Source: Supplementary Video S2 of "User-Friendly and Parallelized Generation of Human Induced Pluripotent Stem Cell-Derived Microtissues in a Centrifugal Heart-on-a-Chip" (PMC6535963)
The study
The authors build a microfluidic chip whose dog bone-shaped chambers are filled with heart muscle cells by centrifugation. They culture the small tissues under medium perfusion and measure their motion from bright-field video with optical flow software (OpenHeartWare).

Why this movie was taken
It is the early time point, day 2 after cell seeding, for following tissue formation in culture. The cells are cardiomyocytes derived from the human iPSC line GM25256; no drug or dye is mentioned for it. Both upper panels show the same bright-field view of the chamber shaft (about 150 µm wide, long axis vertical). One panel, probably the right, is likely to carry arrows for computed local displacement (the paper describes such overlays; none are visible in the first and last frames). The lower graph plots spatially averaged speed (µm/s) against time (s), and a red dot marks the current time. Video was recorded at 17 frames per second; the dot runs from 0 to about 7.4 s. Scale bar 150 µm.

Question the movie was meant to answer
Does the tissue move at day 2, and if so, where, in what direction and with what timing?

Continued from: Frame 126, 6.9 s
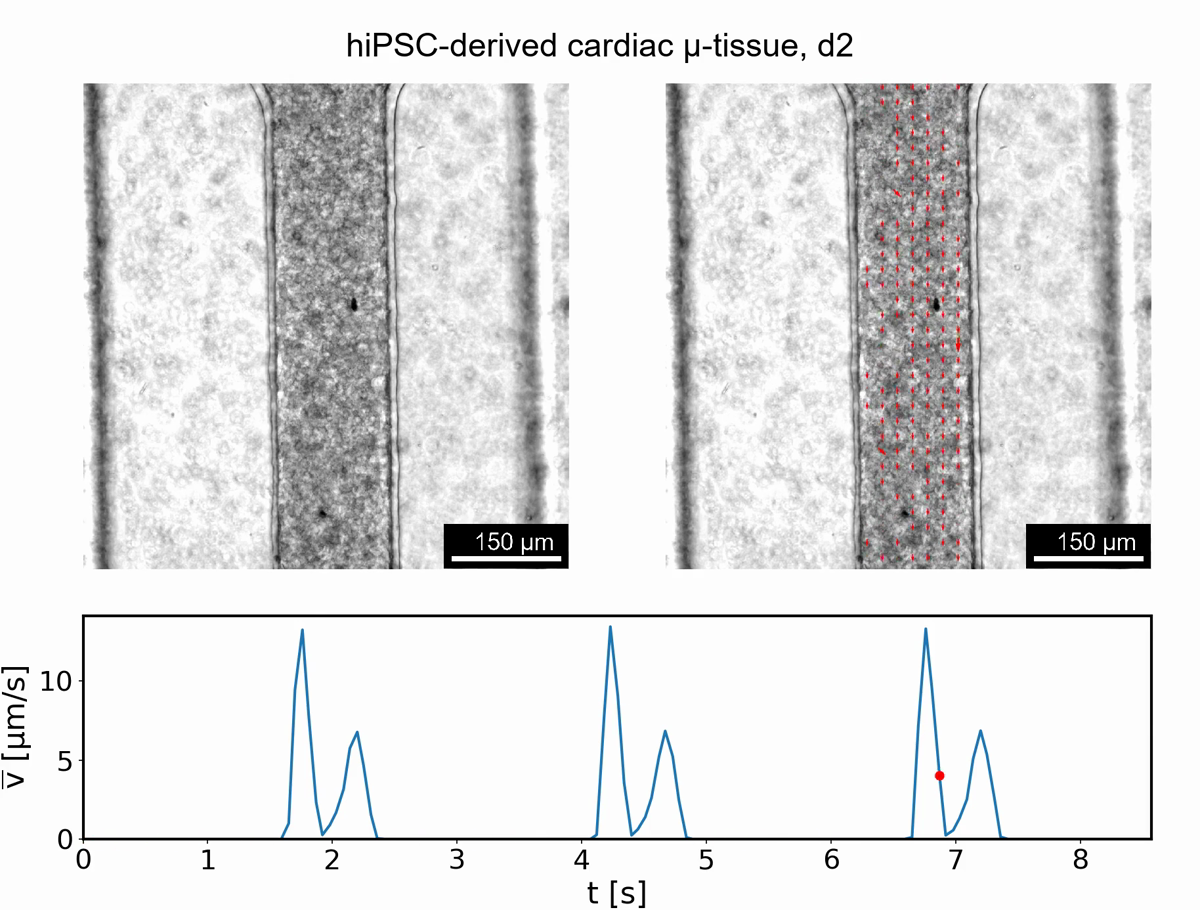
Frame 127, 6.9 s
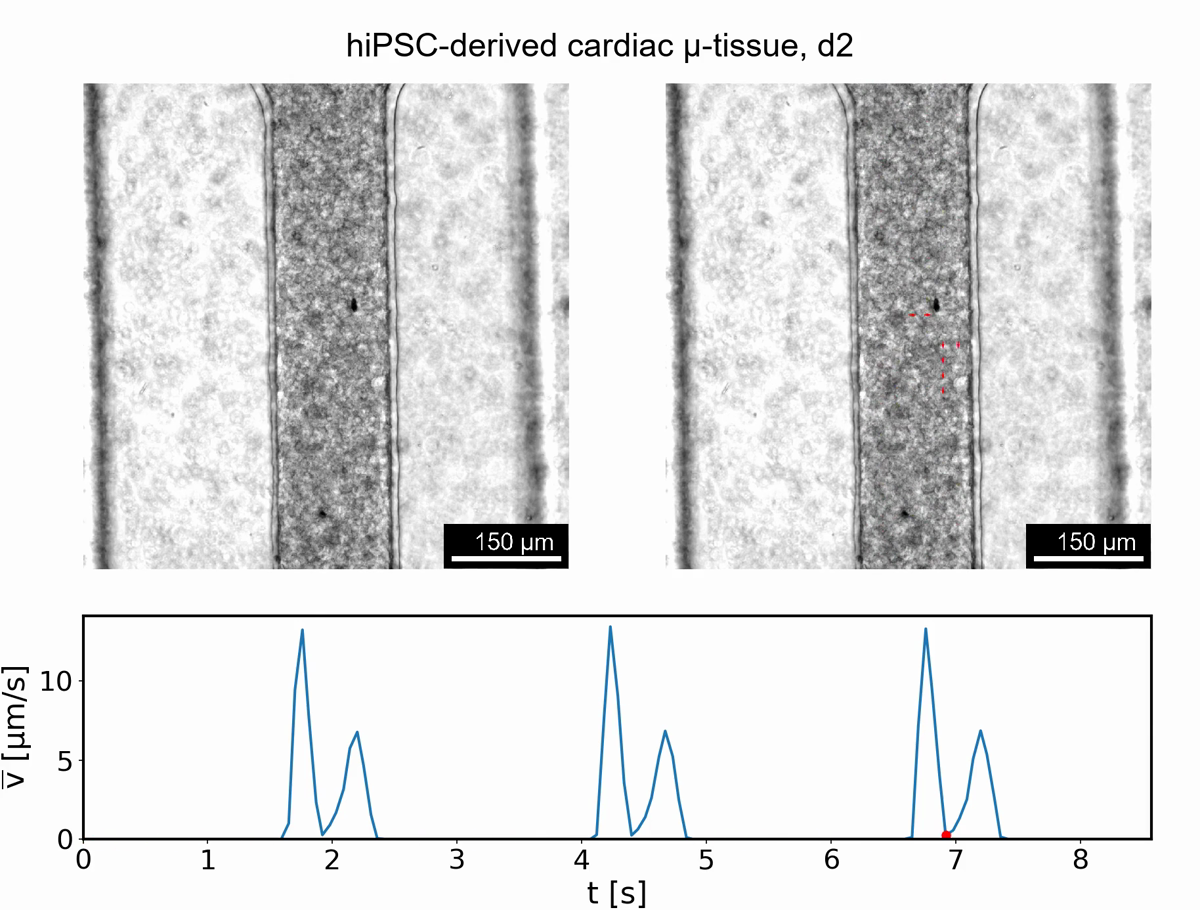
The tissue reaches its third turning point, held near maximal shortening about 0.3 s after the trace first rises. Mean speed falls from about 4 to 0.3 µm/s in one frame, and nearly all cells stop detectably while the tissue remains drawn in. This is probably a brief balance between active pull and the load from stretched matrix, neighbours and wall attachments. In other muscle, slowly shortening cross-bridges bear more force than fast ones, so this near-standstill may lie close to peak force even if calcium is already falling.

The last cells still creeping away from the widening end form a short strip just past mid-shaft, along the same wall as in earlier beats, by another 0.3–0.5 µm. That supports a lasting local difference in force, attachment or calcium handling. Two marks slightly nearer the widening end point sideways. The same two appeared at both earlier turning points, and cells there shift about 0.3 µm back toward that wall, so they are probably the first sideways recoil of the mid-shaft bend rather than noise. No lengthwise return stroke is marked yet.

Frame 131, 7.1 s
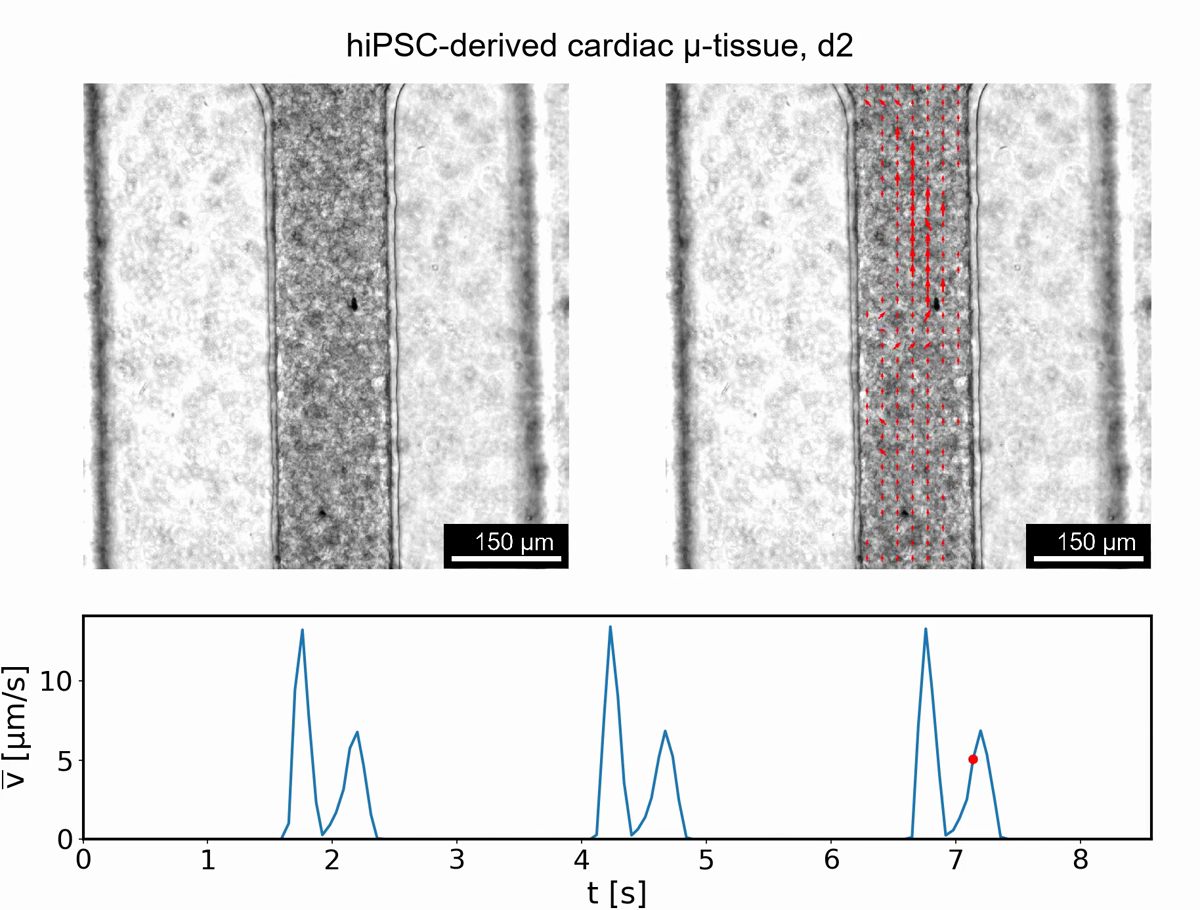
The tissue begins its third relaxation. Its cells reverse toward the widening end, and mean speed roughly doubles with each frame, from about 0.6 to 5 µm/s in 0.2 s. Cross-bridges are probably detaching ever faster as calcium is cleared, letting stretched surroundings recoil. Only about an eighth of the inward stroke is recovered.

Release again starts in the upper core and, just past mid-shaft, toward the wall opposite the last inward motion. The late-stopping side follows 0.1–0.2 s later. Three repeats favour a lasting regional difference in force decay or wall drag.

Upper core cells now lead, so mid-shaft tissue is re-lengthening. Cells right at the widening end move more slowly than those behind them; because they had also moved less during contraction, the tissue between had been stretched and is now shortening back.

Oblique marks at mid-shaft appear from the first slow frames, at the same spot: about half of the sideways offset there is already undone, well ahead of the lengthwise return. The bend may therefore have its own elastic recoil, or the force that holds it may fall first.

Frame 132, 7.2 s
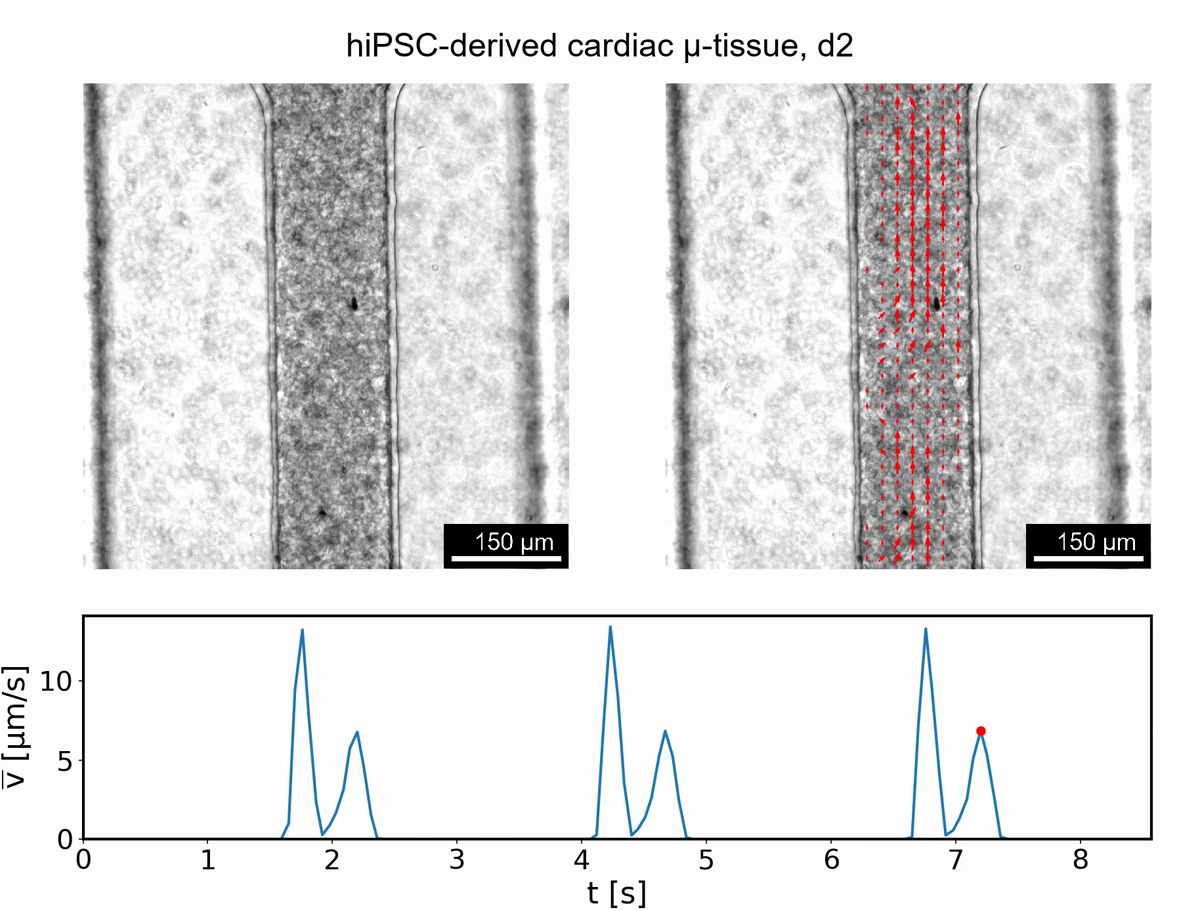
The tissue reaches its fastest recoil of the third relaxation, probably the point where the remaining elastic drive is balanced by drag and by cross-bridges that still hold. Mean speed rises from about 5 to nearly 7 µm/s, no longer doubling, and the trace falls from here. This peak matches the two earlier beats within a few percent, so force decay and recoil appear as reproducible as contraction. About a quarter of the inward stroke is now recovered.

Release has spread along the shaft. Cells at the widening end have sped up but still run about 15% slower than the upper core, so the tissue between them keeps shortening back. Core cells toward the far end have also sped up, off-centre toward the late-stopping wall, which fits a delayed rather than weaker recoil.

Cells just past mid-shaft remain slowest between these faster regions. Since they also moved least in contraction, the strains on either side are being undone: tissue nearer the widening end re-lengthens and tissue beyond, previously stretched, shortens.

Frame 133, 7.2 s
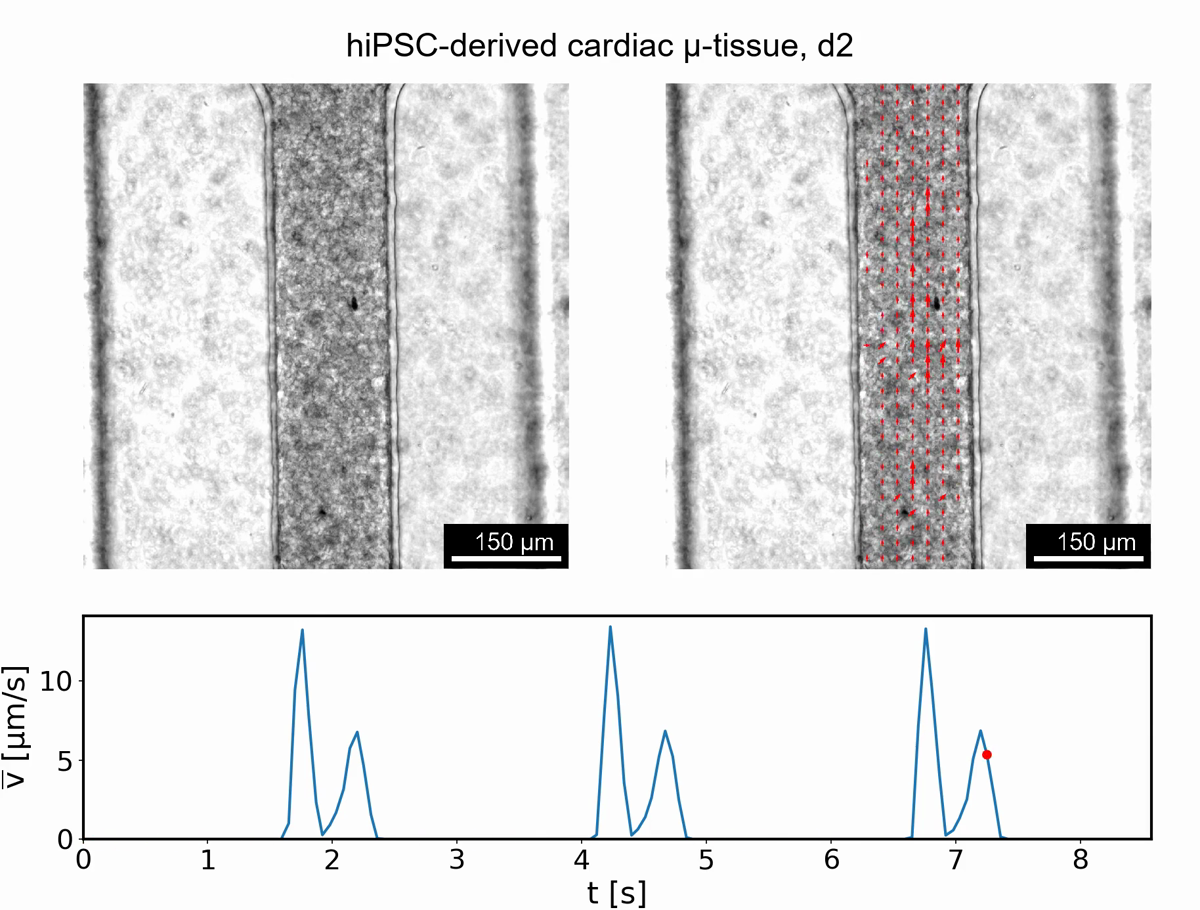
The tissue passes its fastest recoil and begins to brake, still lengthening toward the widening end. Mean speed falls from nearly 7 to just over 5 µm/s in one frame, and a little over 40% of the inward stroke is recovered, as in beat two. Elastic drive from stretched matrix, neighbours and wall attachments is probably running down against viscous drag.

Relaxation also evens out along the shaft. At a similar mean speed on the way up, the upper core clearly led; now most cells move alike. The unevenness therefore depends on the phase of relaxation, which fits regions releasing at staggered times. Cells near the widening end and toward the far end slow most, leaving faster patches in the core and, at mid-shaft, off-centre toward one wall.

Some mid-shaft cells straighten and speed up, but those just beyond stay slow, so neighbours slowing to match them accounts for much of the evening out. The reversal of strain around this zone has probably slowed, although coarse displacement steps could hide gradients.

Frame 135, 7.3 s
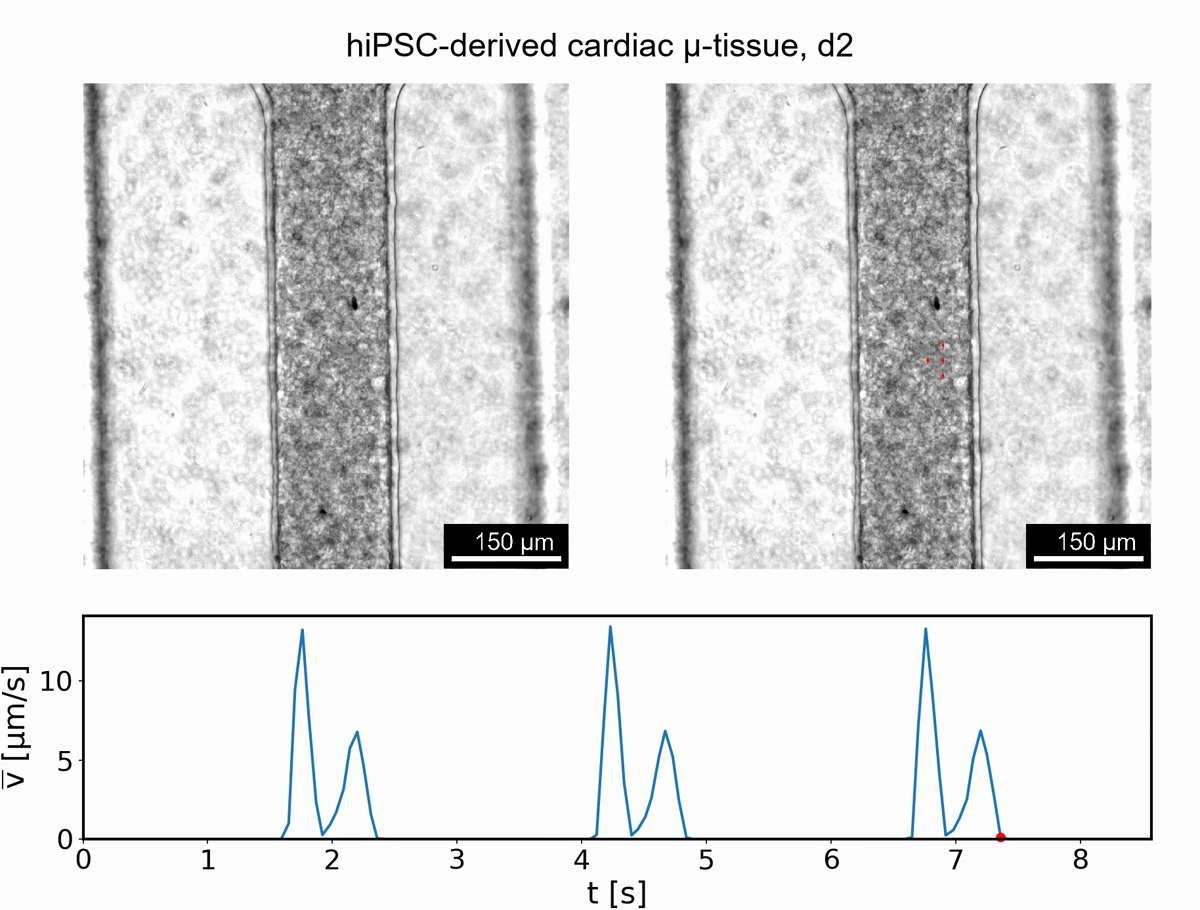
The tissue nears the end of its third relaxation and is re-entering diastole, about 0.7 s after the beat began. Mean speed falls from about 5 to 2.6 and then nearly 0 µm/s in two frames, as elastic recoil is probably spent and few cross-bridges still hold force.

The stopping order repeats beat two. Motion fades beside the walls first and lingers in the core near the widening end and in a band from mid-shaft onward, off-centre toward one wall. A tiny patch in that band, just past mid-shaft, is the last still marked. This recurrence fits a lasting local delay in calcium clearance, force decay or drag.

At 2.6 µm/s, however, the cells still marked all show the same smallest step while the rest show none, so cells slower than a few µm/s register as still. About 80% of inward travel is recovered here, more than the trace alone would give, and core cells still lie about 0.6 µm from rest. As after earlier beats, part of the relaxation runs as a slow tail beneath the speed trace.

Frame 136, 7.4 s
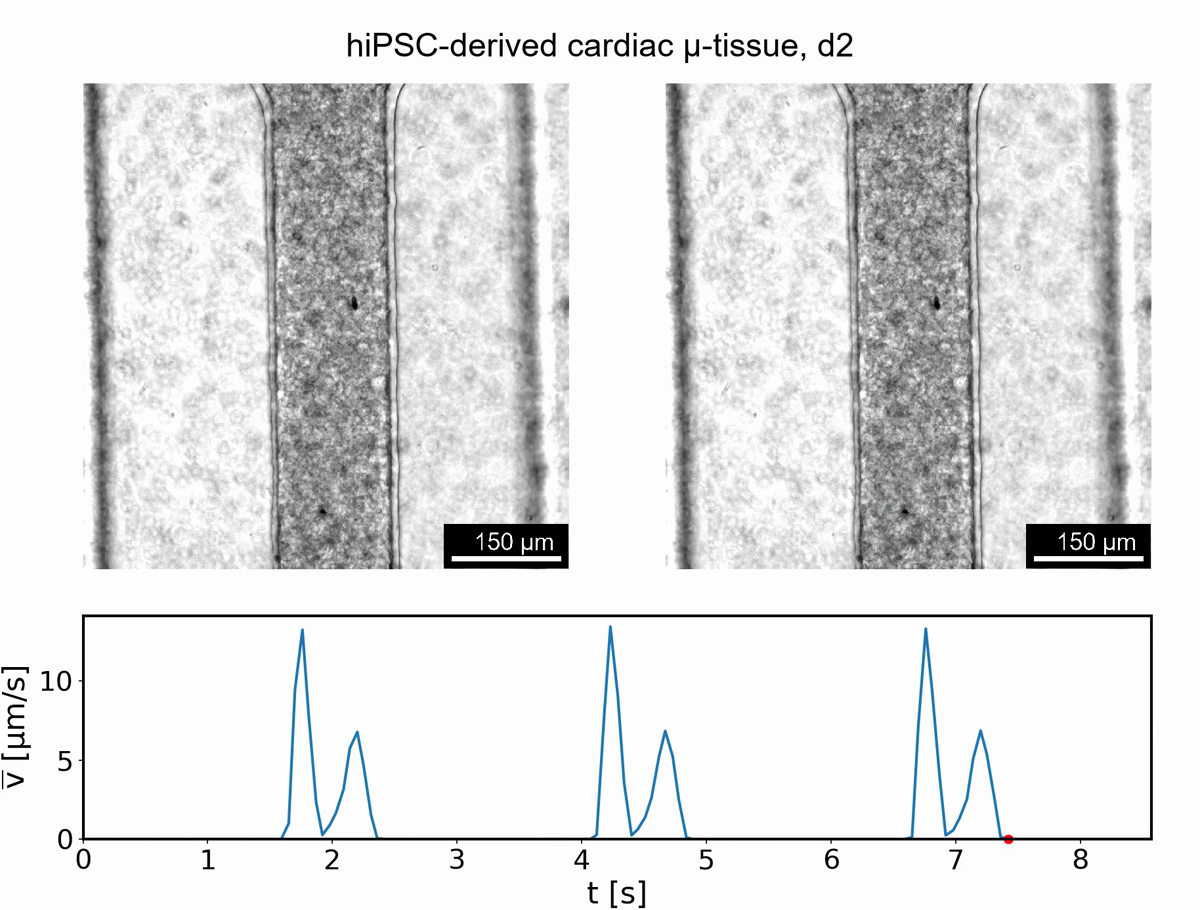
The tissue is back in early diastole: the last small patch just past mid-shaft has stopped registering, no displacement is marked anywhere, and mean speed is zero. Core cells still lie about 0.35 µm from rest, a residue that crept away over about a second after earlier beats. Most cells probably now have falling cytosolic calcium and few attached cross-bridges, while pacemaker cells begin another slow depolarisation.

The movie's answer is therefore yes: by day 2 these cardiomyocytes move together, about every 2.5 s. Cells shift about 1.8 µm on average along the shaft away from its widening end within 0.3 s, roughly 2–3 µm in the core but only about 1 µm beside the walls, then return over about 0.4 s at half the peak speed, with a slow tail. Such repeatable, near-synchronous motion suggests that cells have re-coupled, but passive pulling could contribute, and calcium or voltage imaging would be needed to separate the two. The oblique mid-shaft motion is a real sideways bend, repeated in each beat, whose cause is unknown. Sarcomere alignment, force and the pacemaker's location also remain unknown.

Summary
The shaft holds a two-day-old heart muscle microtissue that beats without any mentioned stimulus. From other work, spontaneous depolarisation spreads through gap junctions, calcium rises, and myosin pulls on actin; calcium clearance then lets stretched cells, matrix and attachments recoil. This movie shows only the resulting motion.

The tissue rests until about 1.7 s, then beats three times, with shortening fastest near 1.8, 4.2 and 6.8 s. In each beat, core cells move along the shaft away from its widening end, at a mean peak speed near 13 µm/s. They pause about 0.3 s after onset, having moved roughly 2–3 µm, while wall-side cells move only about 1 µm (mean about 1.8 µm). They then return more slowly, peaking near 7 µm/s at 2.2, 4.7 and 7.2 s, probably because cross-bridges detach gradually. Between beats the speed trace reads zero for about 1.7 s, but core cells first creep back the last 0.3–0.5 µm over about a second. The beats are nearly identical, so excitation and force are probably well reproduced.

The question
The movie answers the question clearly for movement and timing, and largely for direction within this view. The day-2 tissue moves about every 2.5 s (about 24 beats per minute), each beat lasting about 0.7 s plus a slow tail. Frames at 1.7–1.8, 4.2–4.3 and 6.7–6.9 s show core cells moving away from the widening end. Frames at 2.1, 4.7 and 7.1–7.2 s show their return, and 0.0 s shows full rest. The speeds and marks describe the 0.1 s after each frame, so they slightly precede the cells' visible shift. Wall-side motion is weak, and the rest of the chamber is out of view. Motion cannot separate active shortening from passive pulling, nor prove electrical coupling, aligned sarcomeres or a pacemaker site.

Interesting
First, a small patch just past mid-shaft, near one wall, is last to stop shortening and last to finish returning. Its cells may clear calcium or lose force late, or drag may delay them. The pattern recurs in all beats (good confidence); the cause is unknown. Faster calcium imaging alongside motion tracking would separate these.

Second, the tissue bends sideways at mid-shaft: cells there shift about 0.5 µm toward one wall while those just beyond shift about 0.4 µm toward the other. The bend forms early in each stroke, is held at full shortening and unwinds before the lengthwise return. A dark particle embedded there moves the same way, so tracking error is unlikely (good confidence in the motion). Uneven attachment, stiffness or oblique cell direction could cause it (a guess). Staining sarcomeres and adhesions there would test this.

Third, all core cells move the same way, but by different amounts: about 3.3 µm in the upper core, 1.8 µm just past mid-shaft and 2.4 µm farther on. The upper-to-middle tissue therefore shortens by about 0.5%, while tissue just beyond, and near the widening end, is stretched by a similar amount. Part of the shaft probably contracts more strongly than its neighbours, and a stronger or better-anchored region beyond the far end may pull on the whole. Imaging the whole chamber, locally blocking contraction and mapping voltage would show where force and excitation arise.

